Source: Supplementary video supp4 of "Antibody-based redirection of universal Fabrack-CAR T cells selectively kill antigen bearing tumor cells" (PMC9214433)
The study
The authors engineer human T cells with a CAR that carries a small peptide (meditope) instead of a tumour-binding domain. The peptide binds a site engineered into "meditope-enabled" antibodies (memAbs), so the added antibody is meant to set which antigen the T cells recognise.

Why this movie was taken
It is one of a set testing a mixed tumour population under different antibody conditions. Equal numbers of two MDA-MB-468 human breast cancer lines were plated together overnight: one expresses HER2 with GFP (green), the other a CD33 fragment with DsRed (red). Fabrack T cells, which carry no stated fluorescent label, and antibody were then added. The file has no condition label; from file order it is probably the anti-HER2 memAb condition, but this is not certain. Live widefield imaging, single panel, one frame every 10 min for 24 h (145 frames). No scale bar is given.

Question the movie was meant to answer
How does each of the two tumour cell populations, green and red, behave over 24 h with the T cells and this antibody?

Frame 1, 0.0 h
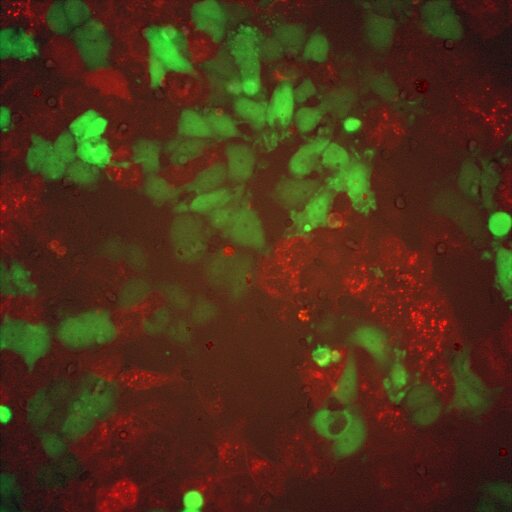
Two MDA-MB-468 tumour populations share one dish, and the added antibody should decide which one the T cells attack. The Fabrack CAR carries only a meditope peptide, so it cannot see a tumour antigen itself. A memAb must first bind HER2 or CD33 and offer its engineered Fab pocket to the peptide. The bridged receptors should then cluster and signal, and the T cell would polarise perforin and granzymes onto that target. HER2 cells next to CD33 cells therefore test whether killing stays confined to the antibody's antigen, which is probably HER2 here, or spills onto neighbours.

At the start, both populations are mostly attached and spread. HER2 cells form cobbled clusters, with GFP filling cytoplasm and nucleus at levels that differ widely from cell to cell, and some extend ruffled or spiky edges. CD33 cells lie flat between them, with faint diffuse DsRed and bright granules, probably DsRed accumulated in lysosomes. A few HER2 cells are compact bright spheres, either dividing or already dying; one frame cannot separate these. The small, unlabelled round bodies scattered over both populations are probably T cells. They are mostly single and show no clear preference for either target, so this frame serves as the baseline before any widespread attack.

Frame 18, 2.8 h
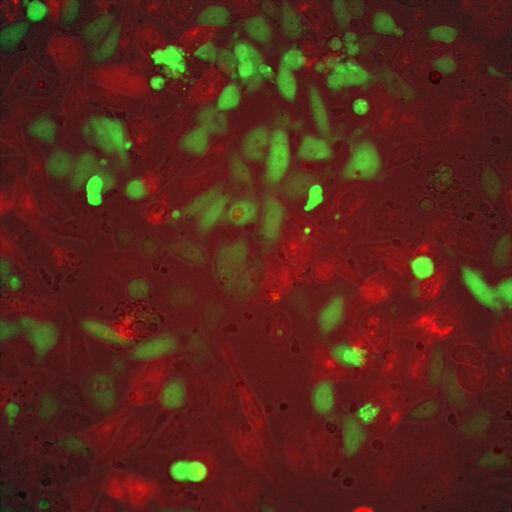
HER2 cells are now loosening from one another and some are dying, while most CD33 cells stay attached, an early bias that fits an anti-HER2 memAb. Their cobbled sheets have broken into separate, narrower cells. One spiky HER2 cell in the central cluster collapsed within half an hour and has stayed a dense, shrunken body. Another near the top rounded by about 1 h, then broke into GFP-filled blebs. The ragged edges I called ruffles at the start may therefore have been retraction already under way.

This blebbing looks apoptotic: granzymes probably activate caspases, and caspase-cleaved ROCK1 is known to drive forceful contraction and blebbing (PMC8087448). The T-cell contacts behind it are not resolved. Narrowing alone does not prove attack: some CD33 cells also elongate, and in a companion movie where most HER2 cells survive, their sheets loosen into spindles over the same hours. The bias therefore rests on the collapses. One mixed patch of DsRed and GFP debris leaves CD33 loss possible. A bright HER2 sphere at the field edge proves to be a doublet as it drifts fully into view by 1.3 h. That is not evidence of division, and neither half has respread.

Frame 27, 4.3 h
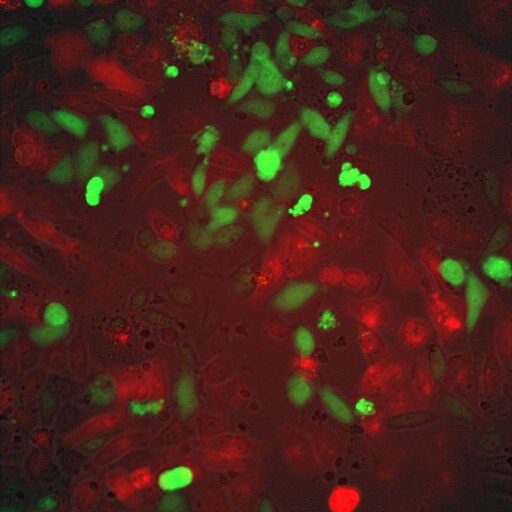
HER2 cells are now dying one after another, with a long retraction followed by a fast collapse. The large angular cell right of the central cluster frays at its edges, contracts by 4.0 h, and is dense lobes by 4.2-4.3 h. A slender neighbour of the cluster breaks into blebs. That switch fits caspase-driven contraction once the lethal signal is committed. The central spindle also rounds into a rough bright ball, but it has not broken up, so its fate is open. The first blebbed cell near the top has dispersed into dim debris, so its membrane has probably failed and leaked GFP.

Retraction alone is not commitment, which tempers my earlier reading of ragged edges: one HER2 cell near the right edge rounds by 3.3 h, then spreads again. In other solid-tumour cells, single T-cell hits can be sublethal and repaired within about an hour (PMC8410835), so recovery does not rule out attack.

Most CD33 cells remain attached. One DsRed sphere becomes two equal halves by 3.8 h, probably by dividing. Another has newly rounded with a rough surface near the top, so some CD33 death is possible. Killing still looks HER2-biased, but T-cell synapses remain unresolved.

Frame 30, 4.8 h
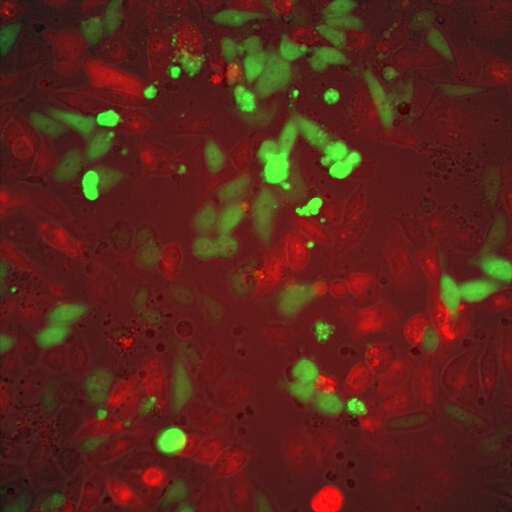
Commitment to death now separates HER2 cells that fail from those that recover. Right of the central cluster, a HER2 spindle is still drawn out at 4.3 h. A faint round body touches its lower end by 4.5 h, that end turns granular, and by 4.8 h the cell is a blebbed ball. The body could be a T cell delivering granzymes or just a bleb, so the sequence fits attack without proving it. Another HER2 cell on the left condenses by 4.7 h, and the slender blebbed cell has lost its anchorage and shifted position.

Elsewhere, rounded HER2 cells near both side edges have re-elongated, so their cortex and adhesions still work. They were probably dividing or transiently detached.

CD33 cells mostly remain spread, but the rough one near the top has broken into unequal pieces, probably dying by bystander injury, off-target killing or background death. The CD33 pair I read as daughters now looks like three unequal bodies, so division is less certain.

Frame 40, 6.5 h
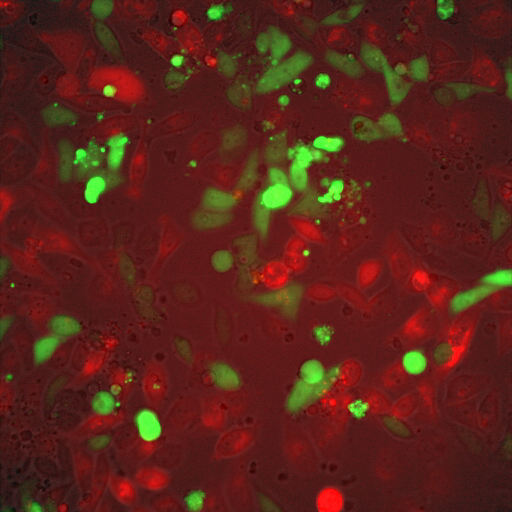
CD33 cells are still completing division beside dying HER2 cells, the clearest sign so far that killing is selective. One CD33 cell below the central cluster rounds by 5.2 h and is two equal halves by 5.5 h. The CD33 bodies whose division I doubted have flattened into attached spindles, so they were probably healthy daughters rather than fragments. A third case, toward the right edge, is doubtful: a round CD33 cell with coarse DsRed granules becomes two unequal parts by 5.7-6.0 h while a small dark unlabelled body, possibly a T cell, stays against it. That could be a faulty division or early death.

HER2 corpses meanwhile move from contraction to disintegration. The condensed HER2 cell on the left bursts into scattered blebs by 5.2 h, and part of the blebbed mass right of the central cluster disperses from about 5.5 h, its fading pieces probably leaking GFP as membranes fail without phagocytes to clear them. The rough ball in the central cluster, by contrast, smooths by 5.3 h and has a tapered end by 5.7 h, so surface roughening can reverse. The bright lower-left doublet loses its waist between 4.0 and 5.2 h and appears as one sphere; its halves may have fused or rolled over one another. Many HER2 cells remain spread. One near the right edge has stayed a smooth sphere since 5.3 h, perhaps detached or held in mitosis, so its fate is open.

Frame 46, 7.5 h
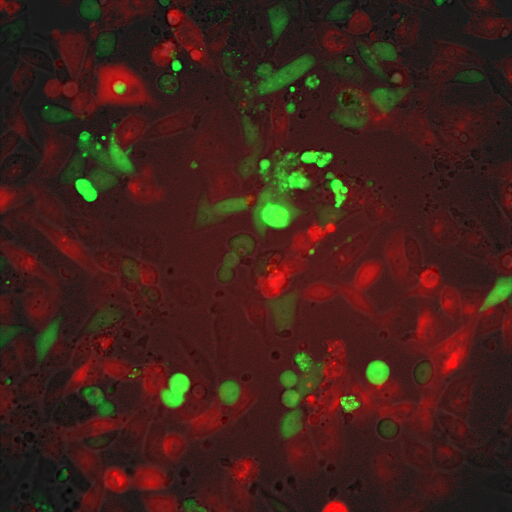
Death has now clearly reached a CD33 cell, so killing is biased toward HER2 cells but not absolute. The CD33 spindle just below the central HER2 cluster is intact at 7.0 h, a rough ball by 7.2 h, and unequal blebs by 7.3 h, an apoptosis-like collapse as abrupt as the HER2 ones. Beside it, a HER2 cell condenses and breaks into granular fragments by 7.0 h. That proximity suggests bystander injury, perhaps from T-cell cytokines or stray granules, but off-target killing or background death remain possible. Another CD33 cell roughens near the bottom.

Both populations also seem to keep dividing. A dim HER2 sphere below the central cluster becomes an equal pair by 6.8 h, and a CD33 sphere at upper left is now two. The bright HER2 sphere at lower left shows two lobes again from 7.0 h, but it was a doublet before its waist vanished, so this need not be a new division. CD33 division alone, which I called the clearest sign of selectivity, is therefore weak evidence: HER2 cells not yet fatally hit probably cycle too. The long-lived smooth HER2 sphere near the right edge draws out into a teardrop at 6.8-7.2 h and rounds again by 7.3 h, which favours intermittent attachment over one continuous mitosis.

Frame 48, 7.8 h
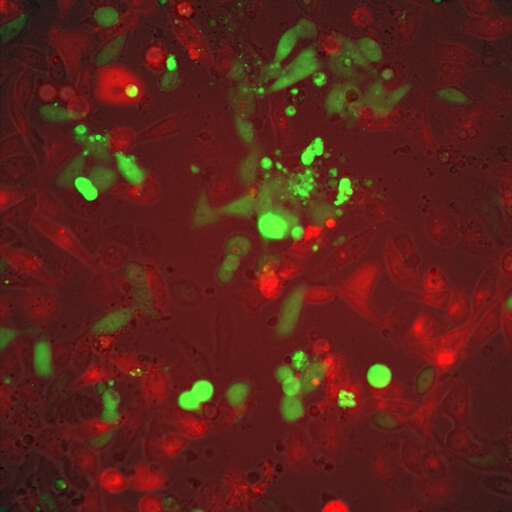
CD33 death is now more than an isolated loss, although HER2 cells continue to dominate the dying. The CD33 cell near the bottom that had begun to roughen disintegrates into a loose scatter of DsRed granules by 7.8 h. A rough CD33 mass beside the lower HER2 debris also loosens into granular fragments. That second loss fits bystander injury, but the bottom cell has less HER2 debris around it, so background or off-target death is also plausible. The overall DsRed haze rises evenly and is probably display scaling, not release.

Within the central cluster, a dense blebbed HER2 mass breaks into finer granules, consistent with late apoptotic disassembly. On the left, one HER2 spindle draws in without blebbing, and another condenses and turns granular at one end, probably an early collapse.

Both populations still include viable cells: a CD33 spindle right of centre broadens into a flat triangle, and a rounded HER2 cell at lower left begins to respread. The bright HER2 pair stays rounded, so its health is undecided.

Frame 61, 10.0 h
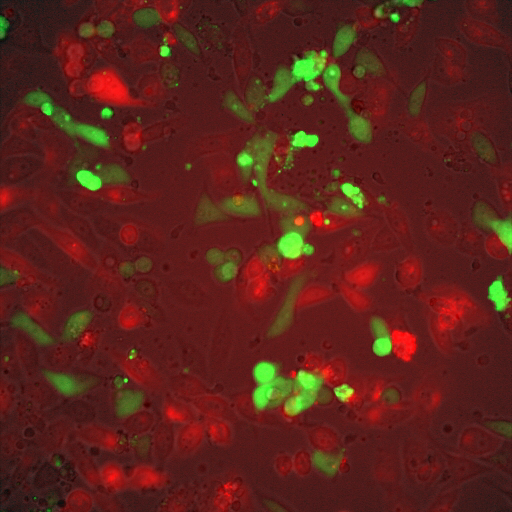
Some HER2 cells can still finish division even as others keep collapsing, so the attack is cell by cell rather than synchronous. The smooth HER2 sphere near the right edge splits into two equal cells at 8.7 h, and one half elongates by 10.0 h. It was still drawn out at 7.2 h, so the rounding that ended in this division lasted only about 1.5 h; it was not merely poorly attached. The bright HER2 pair at lower left shows a single outline at 8.8 h, then two bodies again as it joins the lower HER2 cluster, with one member becoming angular by 9.7 h, consistent with respreading.

Killing continues elsewhere. A HER2 spindle in the upper cluster contracts into a blebbed mass from about 9.0 h, and one near the right edge goes from drawn out to ragged and dense between 9.7 and 10.0 h. The granular HER2 cell on the left now looks spindle-shaped, so it may have recovered.

CD33 loss also continues: beside the new HER2 pair, a spread CD33 cell turns granular by 9.7 h and is blebbed by 9.8-10.0 h. Contact with live HER2 cells makes bystander injury possible, but no T-cell synapse is resolved. Most CD33 cells remain attached.

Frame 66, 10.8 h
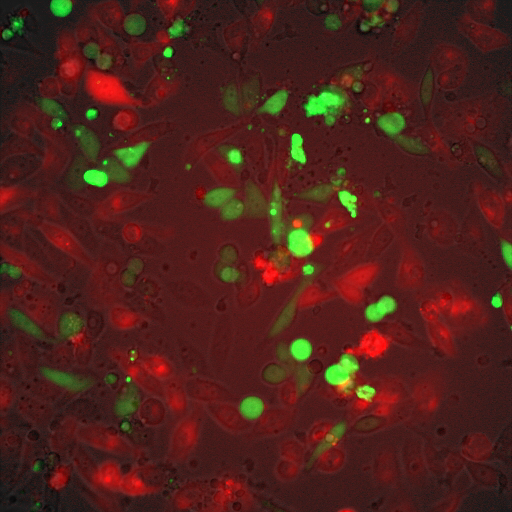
HER2 cells in the lower cluster are losing adhesion to one another and to the dish, so it breaks apart within an hour. Some stretch into spindles, then rounded cells separate, three of them bright, smooth spheres by 10.8 h. Smooth surfaces suggest detachment or mitotic rounding rather than completed apoptosis. The respreading I noted there was not lasting for every cell. One cluster member turns ragged by 10.3 h and probably died. A small unlabelled round body stays among these cells as they separate; it could be a T cell, but no stable synapse is resolved.

Shape change is still reversible in places: a HER2 cell near the bottom rounds by 10.3 h and is a spindle by 10.8 h. In the upper cluster, two HER2 bodies joined by a thin strand draw together without blebbing.

CD33 loss also continues. Just below the central HER2 cells, smooth CD33 bodies turn rough by 10.2 h and are dense blebs by 10.3 h. Dying HER2 neighbours make bystander injury plausible, though not proven.

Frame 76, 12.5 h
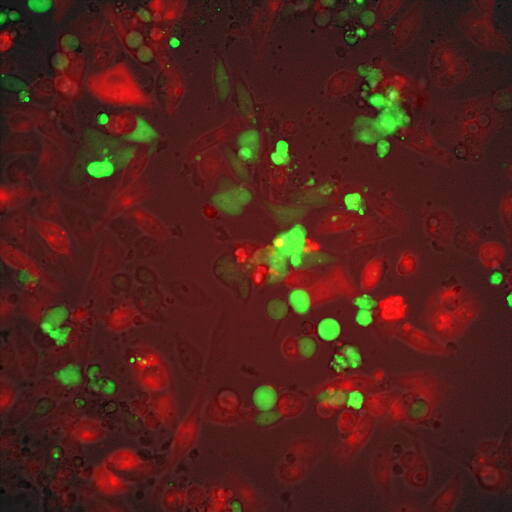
HER2 cells go through another burst of collapse, and rounding now looks like a stage from which they can still die. The smooth HER2 pair below and right of the central cluster stays intact to 11.3 h, then both members bleb by 11.7 h. That near-synchrony could reflect attack on both, or the shared fate of daughters. In the lower cluster, one smooth body turns ragged by 11.3 h while the bright sphere touching it remains smooth at 12.5 h, so death there is cell by cell.

On the left, one HER2 cell granulates by 11.7 h, another collapses by 12.0 h, and a spindle becomes a ragged ball only after 12.2 h. In the upper cluster, spread HER2 cells retract into a growing mass of blebs, probably mixing dying cells with corpses.

Most CD33 cells remain attached, and one right of centre broadens again. A neighbour contracts and roughens by 11.3 h, then stays compact; early death or rounding is possible. T-cell synapses remain unresolved.

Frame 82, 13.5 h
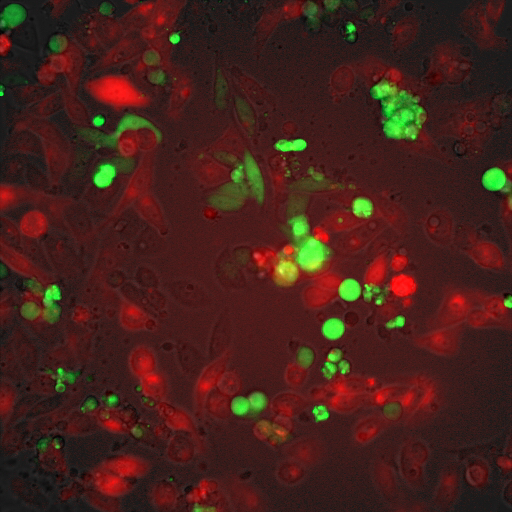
HER2 cells are now both collapsing anew and breaking down as corpses. In the upper cluster, the last flat HER2 area persists to 13.3 h, then contracts into the blebbed mass by 13.5 h. The blebbed pair below and right of the central cluster breaks into granules from 12.8 h and scatters by 13.3 h. The ragged ball on the left similarly disperses from about 13.2 h, consistent with fragmentation and eventual membrane failure.

One blebbed HER2 body right of centre becomes a smoother ball by 13.5 h, possibly swelling as its membrane fails, so smoothness alone does not establish health. Viable HER2 cells remain: one left of the central cluster elongates into a spindle. In the lower cluster, a bright sphere is replaced by two similar spheres, perhaps by division or a neighbour rounding up.

Most CD33 cells stay attached, and one rounded cell near the right edge respreads by 13.0 h. The roughened CD33 cell remains compact, favouring early death over brief rounding, although it has not fragmented.

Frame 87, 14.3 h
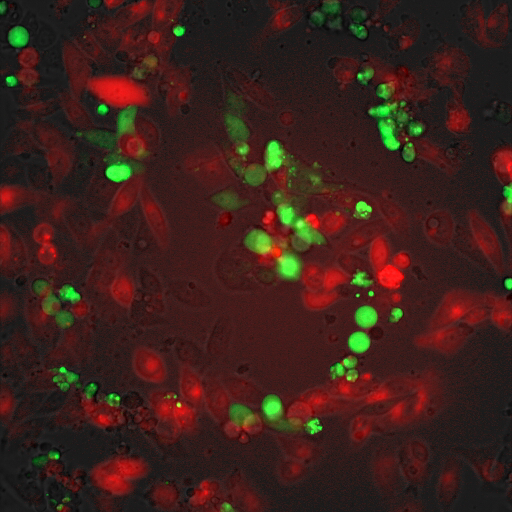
HER2 corpses are coming apart while a few living HER2 cells keep changing shape. In the upper cluster, the compact blebbed mass sheds rounded pieces from 13.7 h and is a loose string of bodies by 14.3 h, consistent with contracted corpses losing cohesion. The HER2 ball right of centre breaks into lobes and granules by 13.8 h, so its brief smoothness, which I read as possible swelling, did not last and late apoptotic disassembly fits better. In the central cluster, one HER2 cell stays stretched until 14.2 h, then shortens abruptly without clear blebbing; its fate is open. One of the paired HER2 spheres near the bottom broadens by 14.3 h, suggesting it is viable and respreading.

CD33 cells also diverge. A sphere on the left elongates by 13.8 h and becomes two by 14.0 h, probably dividing. At upper right, a spread cell collapses into a rough, granular body by 13.7 h and stays compact, probably dying. No bright HER2 debris touches it, so bystander injury is less obvious there.

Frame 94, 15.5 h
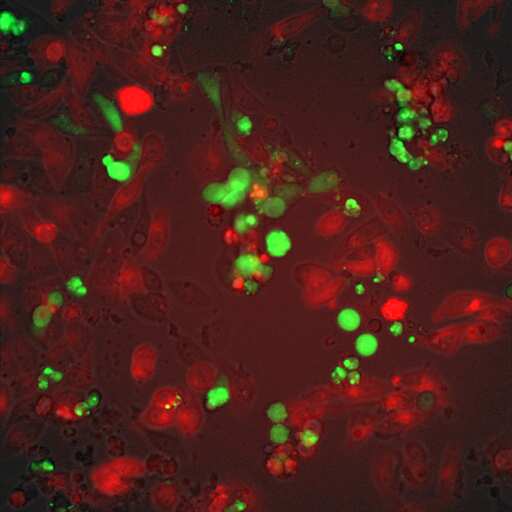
HER2 cells are failing where they had seemed able to recover, while a few stay flexible. The central cluster is pulled into a compact clump by 14.5 h, and one of its cells is a free, coarsely lobed ball by 15.0 h that has not broken up since, an early apoptotic look. A smooth HER2 sphere at upper left breaks into lobes. In the group near the bottom, one HER2 cell is a ragged ball by 15.5 h, so the respreading I called a sign of viability there did not protect that group. Beside it, two equal dimmer spheres appear at 15.2 h, perhaps by division.

CD33 cells in contact with that group collapse into rough, lobed bodies by 15.0 h, and more gather beside the upper HER2 corpses. This clustering of CD33 loss around HER2 death favours bystander injury, though off-target killing remains possible. Overlapping DsRed and GFP debris could be superimposed fragments. One very bright CD33 spindle rounds only at 15.5 h, fate open; most CD33 cells stay attached.

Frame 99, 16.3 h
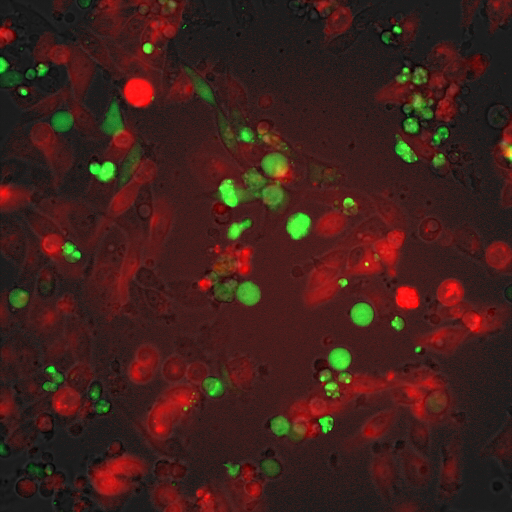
HER2 cells in the same cluster now diverge, one collapsing while its neighbours change shape without damage. In the central cluster, the clump separates, and one member goes from smooth to lobed by 15.8-16.0 h while several neighbours remain rounded. Just beside it, a HER2 cell that is a clean oval at 15.7 h spreads into an angular, flattened shape over about 40 min. Its GFP dims as the cell thins, but its outline stays whole, so the fading is better explained by respreading than by a leaking membrane. The free lobed ball is still intact, so an early apoptotic look need not mean rapid disintegration.

Other HER2 cells also remain flexible: at upper left, one rounds smoothly by 16.2 h, its fate open, and a neighbouring spindle broadens into a triangle.

CD33 cells mostly stay attached, and one rounded cell at lower left is a pair by 15.7 h, probably after dividing. The very bright CD33 spindle is now a smooth sphere, favouring mitotic rounding over collapse, but it has not split.

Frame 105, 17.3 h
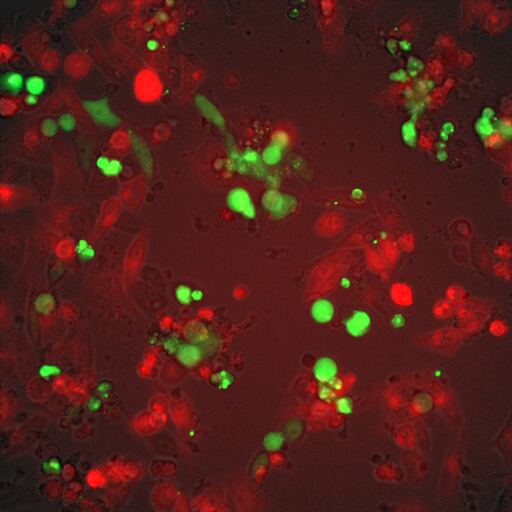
Some HER2 cells are still alive and able to divide. At upper left, the HER2 cell that rounded smoothly is two equal spheres by 16.7-16.8 h, within about half an hour, so its rounding was mitotic. The dim HER2 cell beside the central cluster draws in from a flat polygon to a spindle at 16.8 h and is a brighter, rounded body by 17.0 h. Its GFP brightens as the cell thickens again, which confirms that it kept its contents while spread. It may be rounding for division or losing adhesion, so its fate is open.

Corpses and unanchored cells mainly relocate. The lobed HER2 ball drifts against a smooth HER2 sphere and away again without breaking up, while the mixed HER2-CD33 clump below the centre travels together toward the lower left. T cells may be tugging that clump, though fluid flow could also move it.

CD33 loss continues: near the right edge, a smooth sphere gives way to rough, granular bodies, probably apoptosis. The very bright CD33 sphere has become slightly oval but remains undivided.

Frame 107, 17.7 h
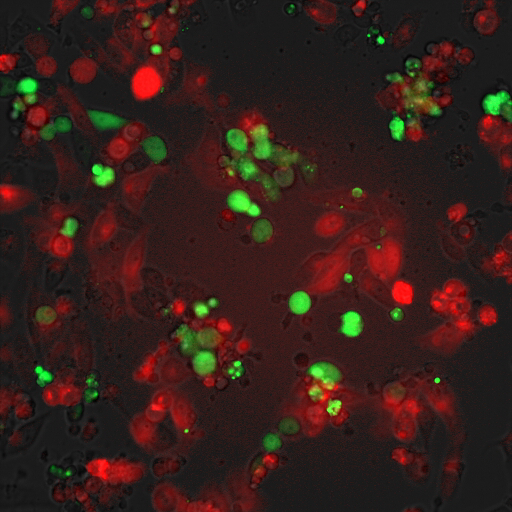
HER2 cells that were still anchored are now letting go within minutes, mostly without blebbing. The spindle reaching from the upper side of the central cluster shortens by 17.5 h and is a smooth body against its neighbours by 17.7 h. A left-hand HER2 spindle broadens to a triangle, then rounds. Below the cluster, what is probably the contracting cell from earlier briefly draws out, then separates as a smooth sphere. Such intact outlines fit adhesion loss or mitotic rounding, so none can yet be called dead. At upper left, however, one bright HER2 sphere appears to turn ragged, probably an early collapse.

CD33 loss continues toward the right edge, where a spread cell gives way to a cluster of rounded, granular bodies. The broad CD33 cells right of centre remain flat beside HER2 debris, so debris contact alone is not lethal. The very bright CD33 sphere has stayed undivided for about 2 h, making mitotic delay possible. The DsRed haze dims unevenly across the field, probably through display or illumination rather than cell loss.

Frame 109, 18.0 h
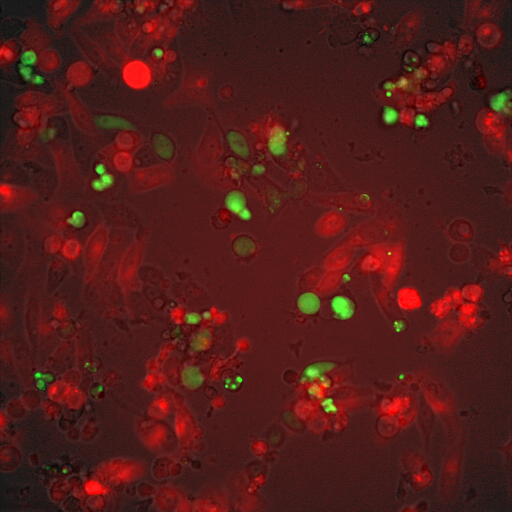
HER2 corpses keep coming apart while the surviving cells of both populations hold their shape. At upper left, the HER2 sphere I suspected of early collapse is separate lobes by 17.8 h and still lobed at 18.0 h, supporting apoptosis. Below it, a compact three-lobed HER2 corpse loosens so that its lobes stand apart, consistent with contracted fragments losing cohesion.

The two dim HER2 spheres beside the upper-left spindle move together by 17.8 h and look faint and ragged at 18.0 h. In that single frame the GFP-bright area roughly halves across the whole field, at a change of focus or exposure, so the fading cannot be scored as membrane failure or death for these or any other dim HER2 cells. One central HER2 cell is now a clean oval with a visible nucleus, so probably alive.

Most CD33 cells remain spread. One left-hand triangle shortens into a block without blebbing, and the very bright CD33 sphere is round again and undivided, consistent with mitotic delay, though a detached cell is equally possible.

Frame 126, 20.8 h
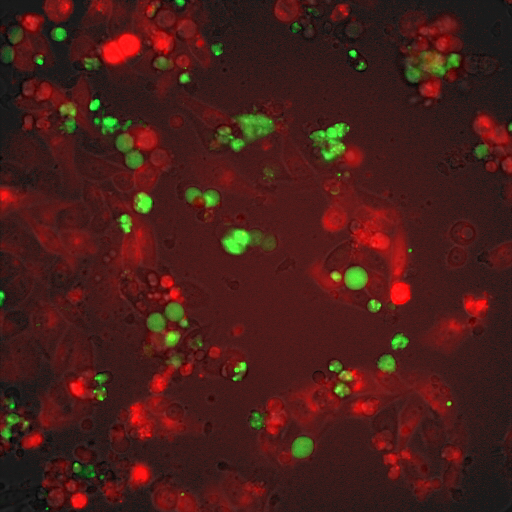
HER2 cells that had held out longest now divide or collapse, so survival to this point is not resistance. Below the central cluster, the dim HER2 cell that rounded at 17.7 h is two equal spheres by 19.0 h. On the left, the HER2 cell that also rounded at 17.7 h stays a smooth sphere to 19.5 h and is an equal pair by 19.8 h. Both were therefore in mitosis, not simply detaching.

Others die. At upper left, a HER2 spindle broadens to a triangle, holds it to 20.0 h, turns ragged by 20.2 h and is scattered fragments by 20.8 h, an apoptosis-like sequence. A bright HER2 sphere above the centre becomes part of a lobed mass by 20.3 h. Near the bottom, a flattened HER2 oval rounds into a rough ball only after 20.3 h, probably dying. Two smooth HER2 spheres stay intact.

The very bright CD33 sphere is two equal cells by 18.8 h, after about 3.3 h round, confirming prolonged mitosis rather than detachment. CD33 loss continues right of centre, where part of the attached group becomes granular by 20.3 h beside a smooth HER2 sphere. No T-cell synapse is resolved there, so bystander, off-target and background death all remain possible. GFP recovers by 18.2 h, so its earlier dimming was not leakage.

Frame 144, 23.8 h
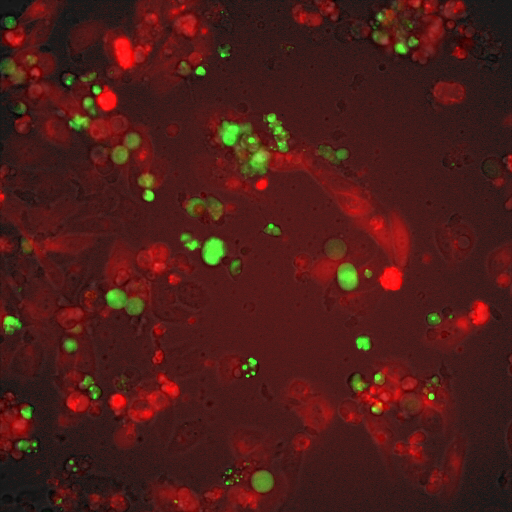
By about 24 h the HER2 population has almost no spread cells left, while many CD33 cells remain attached and motile, the selectivity expected of an anti-HER2 memAb. The flat HER2 patch on the upper side of the central cluster opens into a ring by 21.3 h, retracts into ragged arms, then contracts into rounded lobes by 22.3 h and gathers against neighbouring corpses. Below it, the two daughters of the 19.0 h HER2 division elongate briefly at about 21.0-21.3 h, then condense into small lobed bodies, so a completed division did not protect them.

A few HER2 cells persist. Smooth spheres remain at left and near the bottom. The sphere right of centre, still single at 21.3 h, is two nearly equal halves at 21.5 h, probably by division; by 23.7 h the pair shares one oval outline with a bright band across it, so the halves may overlap or be failing to separate. These cells retain GFP, so their membranes are probably intact, but none has respread.

The very bright CD33 daughters separate by 22.8 h, one after a transient extension. Right of centre, CD33 cells stretch into long spindles that reach the HER2 corpses by 23.3 h, so that group was only partly lost. CD33 debris elsewhere still leaves bystander, off-target and background death unresolved.

